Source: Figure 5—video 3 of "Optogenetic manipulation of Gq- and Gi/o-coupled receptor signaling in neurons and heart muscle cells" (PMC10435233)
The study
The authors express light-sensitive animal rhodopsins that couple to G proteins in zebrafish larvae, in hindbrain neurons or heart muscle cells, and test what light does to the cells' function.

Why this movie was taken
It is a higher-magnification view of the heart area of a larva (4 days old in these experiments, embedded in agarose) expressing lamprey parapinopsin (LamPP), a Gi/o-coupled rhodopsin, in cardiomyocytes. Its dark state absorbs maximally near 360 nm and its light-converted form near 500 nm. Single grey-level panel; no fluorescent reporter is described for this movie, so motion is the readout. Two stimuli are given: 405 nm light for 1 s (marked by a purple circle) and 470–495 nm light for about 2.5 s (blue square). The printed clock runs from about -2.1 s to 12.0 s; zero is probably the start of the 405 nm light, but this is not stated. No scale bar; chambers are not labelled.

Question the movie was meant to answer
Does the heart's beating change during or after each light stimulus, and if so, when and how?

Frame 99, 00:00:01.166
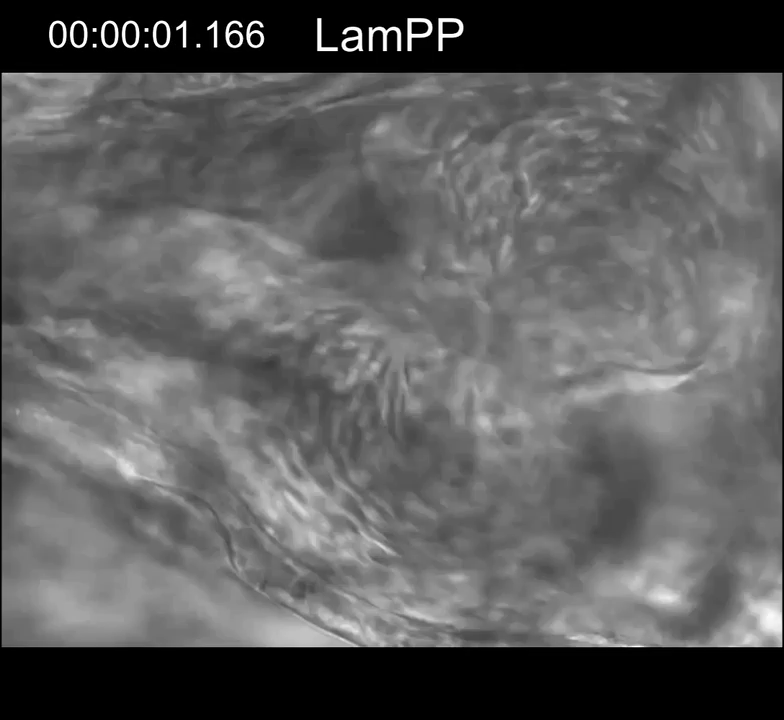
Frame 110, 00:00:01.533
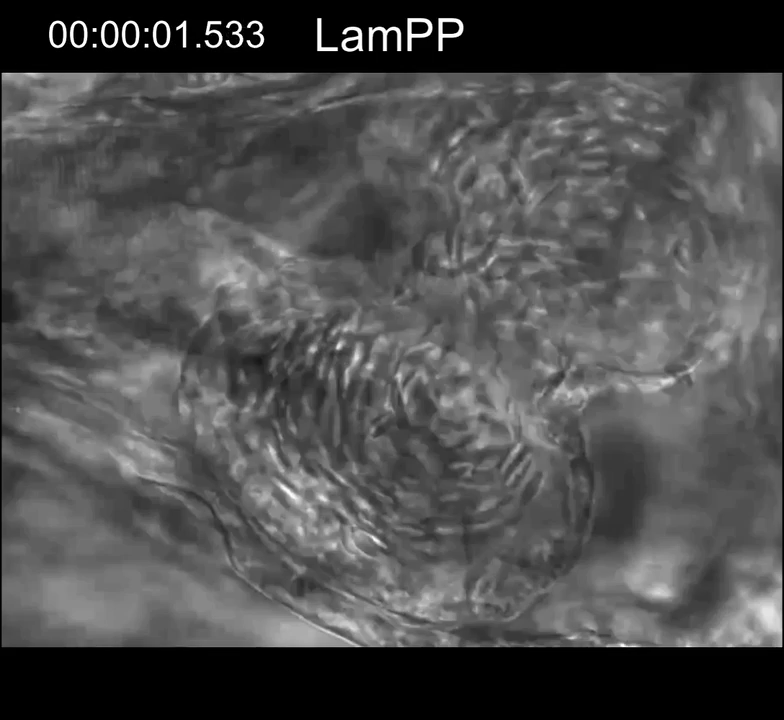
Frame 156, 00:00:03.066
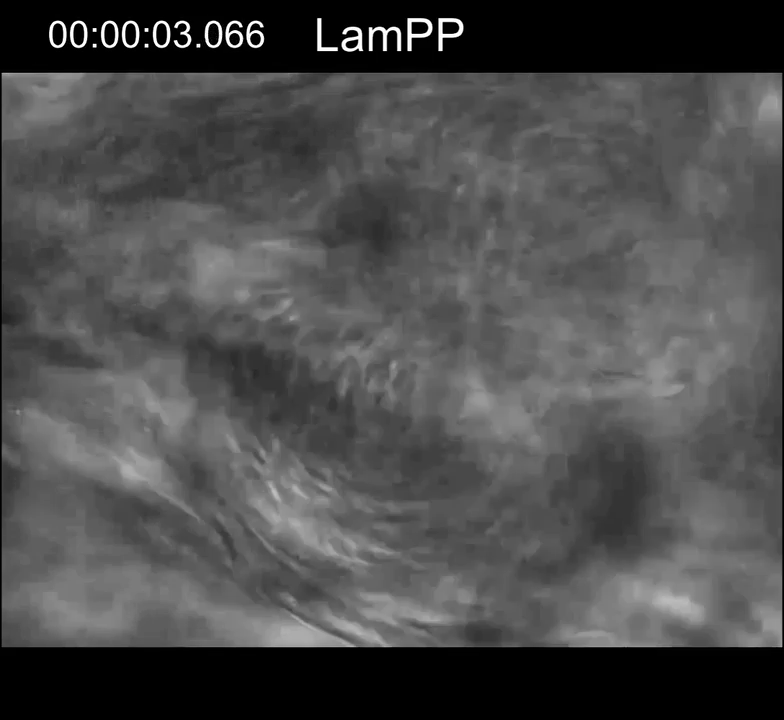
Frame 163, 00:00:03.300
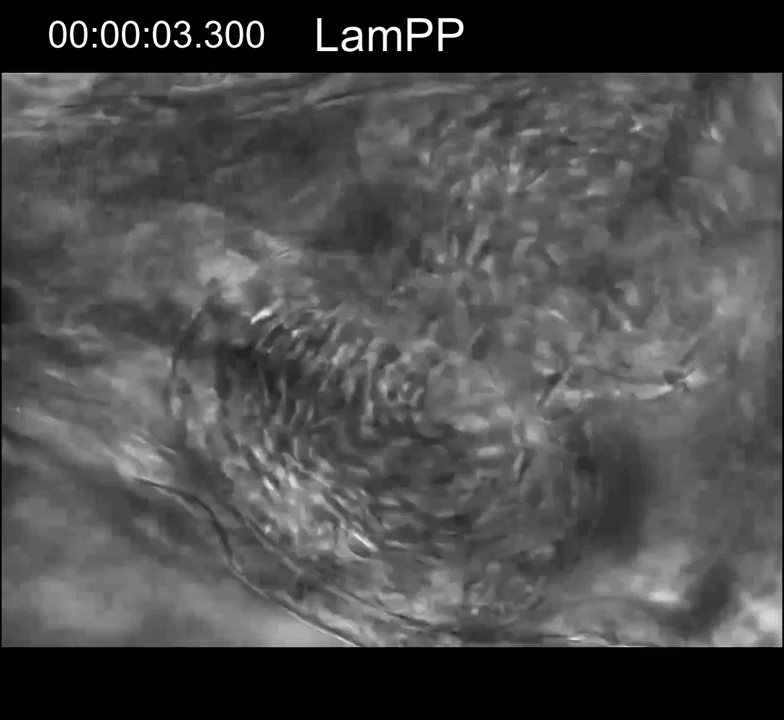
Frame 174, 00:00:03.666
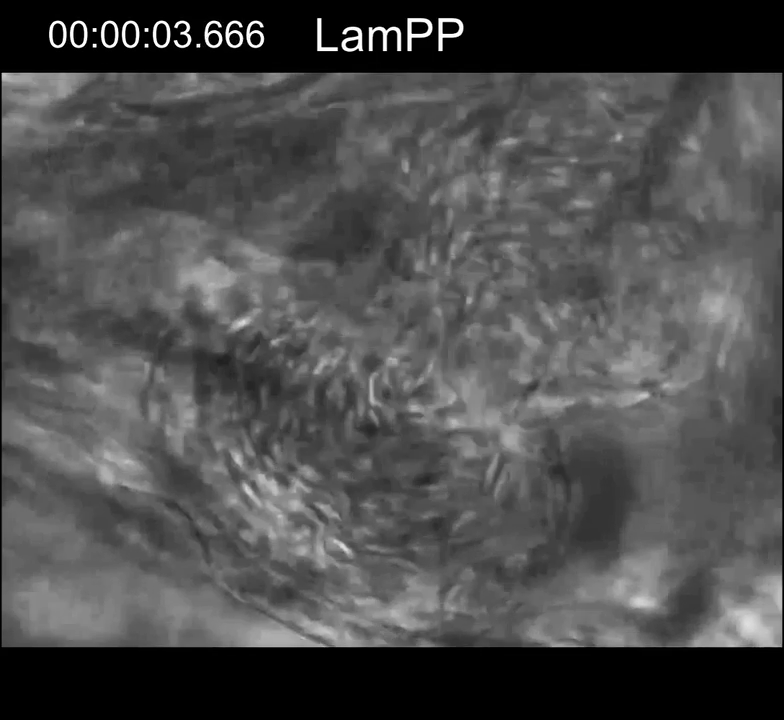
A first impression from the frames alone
The heart stops with both chambers full at once, a state not seen while it beats. Seen: from 1.166 s, and clearly from 1.5 s, the upper chamber's lower border and the rounded, cell-packed lower chamber are visible together. In beating views the upper chamber's thin edge and a full lower chamber exclude each other. Inference: the myocardium is relaxed throughout and no escape beats appear in clear views, so venous pressure probably fills atrium and ventricle in series, possibly through an open valve. LamPP may hyperpolarize working cardiomyocytes as well as pacemaker cells, since it is expressed in the heart muscle generally; silencing the pacemaker alone would look the same here. If working myocardium is also held down, it should be hard to pace during arrest.

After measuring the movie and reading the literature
A light-stopped fish heart rests relaxed and full
In the one fish larva filmed closely enough, violet light stops the heart with both chambers relaxed and full of blood that still creeps slowly; the authors already show that a heart stopped by a related light-sensitive protein is relaxed and enlarged.

Pacing, voltage recording and valve imaging during arrest do not exist for this movie, so cause and mechanism are untested.

What is seen is clear. In the one LamPP arrest filmed at this magnification, two rounded chambers packed with blood cells are visible together through frame 152, with high cell texture in 13 of 13 distinct clear images. Static tissue keeps its texture, and no contraction occurs in these frames. From frame 156 static tissue slides too, so the end of the quoted range says little about the heart.

The statement that this state is absent while beating is weaker. The movie shows about 8.6 distinct images per second and mainly two beat phases, and the edge scores did not establish exclusion: they correlate -0.45 before light but +0.74 after. The LamPP chambers are about as full as their beating extremes, not clearly larger. Better support comes from one MosOpn3 larva in Figure 4-video 4: the ventricle extends while the atrium retracts in the last beats, then both pass those positions and stay there.

The arrested heart is not quite still. Over frames 114-150 blood cells drift leftwards from mid-atrium, left and down in both junction windows, and across the ventricle. This fits slow passive filling through a partly open junction. Against it, upper-atrial cells move away from the junction, one junction window matches weakly, and only two of four boundary windows move outward; the ventricular right wall moves inward, so the ventricle widens by only about 3 px. Elastic settling or a shift of the heart may explain part of it.

The first reader's mechanism is reasonable but not shown. Pacemaker silencing alone would look the same; halorhodopsin light over that region is reported to stop the zebrafish heart. Relaxation does not prove hyperpolarisation either: GtACR1 enlarges the arrested heart too, yet arrests cardiac cells depolarised. The source's barium block favours a potassium conductance, and expression in all cardiomyocytes makes a direct effect on working muscle plausible.

Most of this is already in the source: MosOpn3-arrested hearts are stated to be relaxed, area rises to about 1.12 in 5 s, hyperpolarisation through GIRKs is proposed, and the authors' video shows both chambers full. Figures 4 and 5 were opened; Figure 6 and the figure supplements were not opened as images. What is left is a chamber-resolved view for LamPP and slow blood drift, from one larva and expected from ordinary diastole. Pacing the ventricle during arrest would be the useful test.

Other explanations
1) Pacemaker silencing alone: same picture expected. For: halorhodopsin light over the zebrafish pacemaker region stops the heart (review). Against it as sole cause: rhodopsin is in all cardiomyocytes, which does not exclude it. About 35%.
2) Depolarised arrest that ends relaxed: GtACR1 arrest also enlarges the heart although GtACR1 arrests cardiac cells depolarised; so relaxation does not prove hyperpolarisation. For LamPP the barium block favours a potassium conductance. About 5%.
3) An ordinary state hidden during beating by blur and two-phase sampling: accounts for the sharpness and weakens 'not seen while it beats'. The MosOpn3 chambers passing their sampled beating positions argue against it there only. About 30% for this LamPP larva.
4) Focus shift or display artefact: static tissue keeps texture and position. Under 3%.
5) Drift of the larva: excluded for frames 114-150 (static patches about 1 px or less) but real for 156-183. A leftward shift of the heart itself explains part of the wall movement.

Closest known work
Nearest is the source, PMC10435233 (opened): same relaxed, enlarged arrest for MosOpn3. What is left: a chamber-resolved view for LamPP and slow blood drift during arrest, from one larva.
PMC8733579 (review, opened in passages): describes Arrenberg 2010, halorhodopsin light stopping atrium and ventricle from the pacemaker region; a pump, no chamber filling in passages read. Arrenberg 2010 itself not opened.
PMC6304430 (opened in passages): GtACR1 arrest is depolarised.
PMC8721037 (opened in passages): Gi-coupled cone opsin slows or stops mouse stem-cell-derived heart cells, mainly through GIRK; no chambers.
PMC10435232 (companion, opened in passages): channelrhodopsin arrest in zebrafish hearts.
PMC6218482 (not opened, abstract only): potassium-channel silencing of cardiomyocytes.

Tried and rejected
Automatic area segmentation of MosOpn3 chambers failed as brightness changed; edge positions were used, ignoring frames 70-72 where the left-edge finder failed. The atrial-edge score gave opposite signs before and after light and was not used as proof. Frames 156-183 rejected because static tissue moved. Three low-magnification LamPP movies could not show chambers and Fig 5-video 1 was too saturated for size. No absolute flow speed (no scale bar) and no heart rate (strobed near the sampling limit).

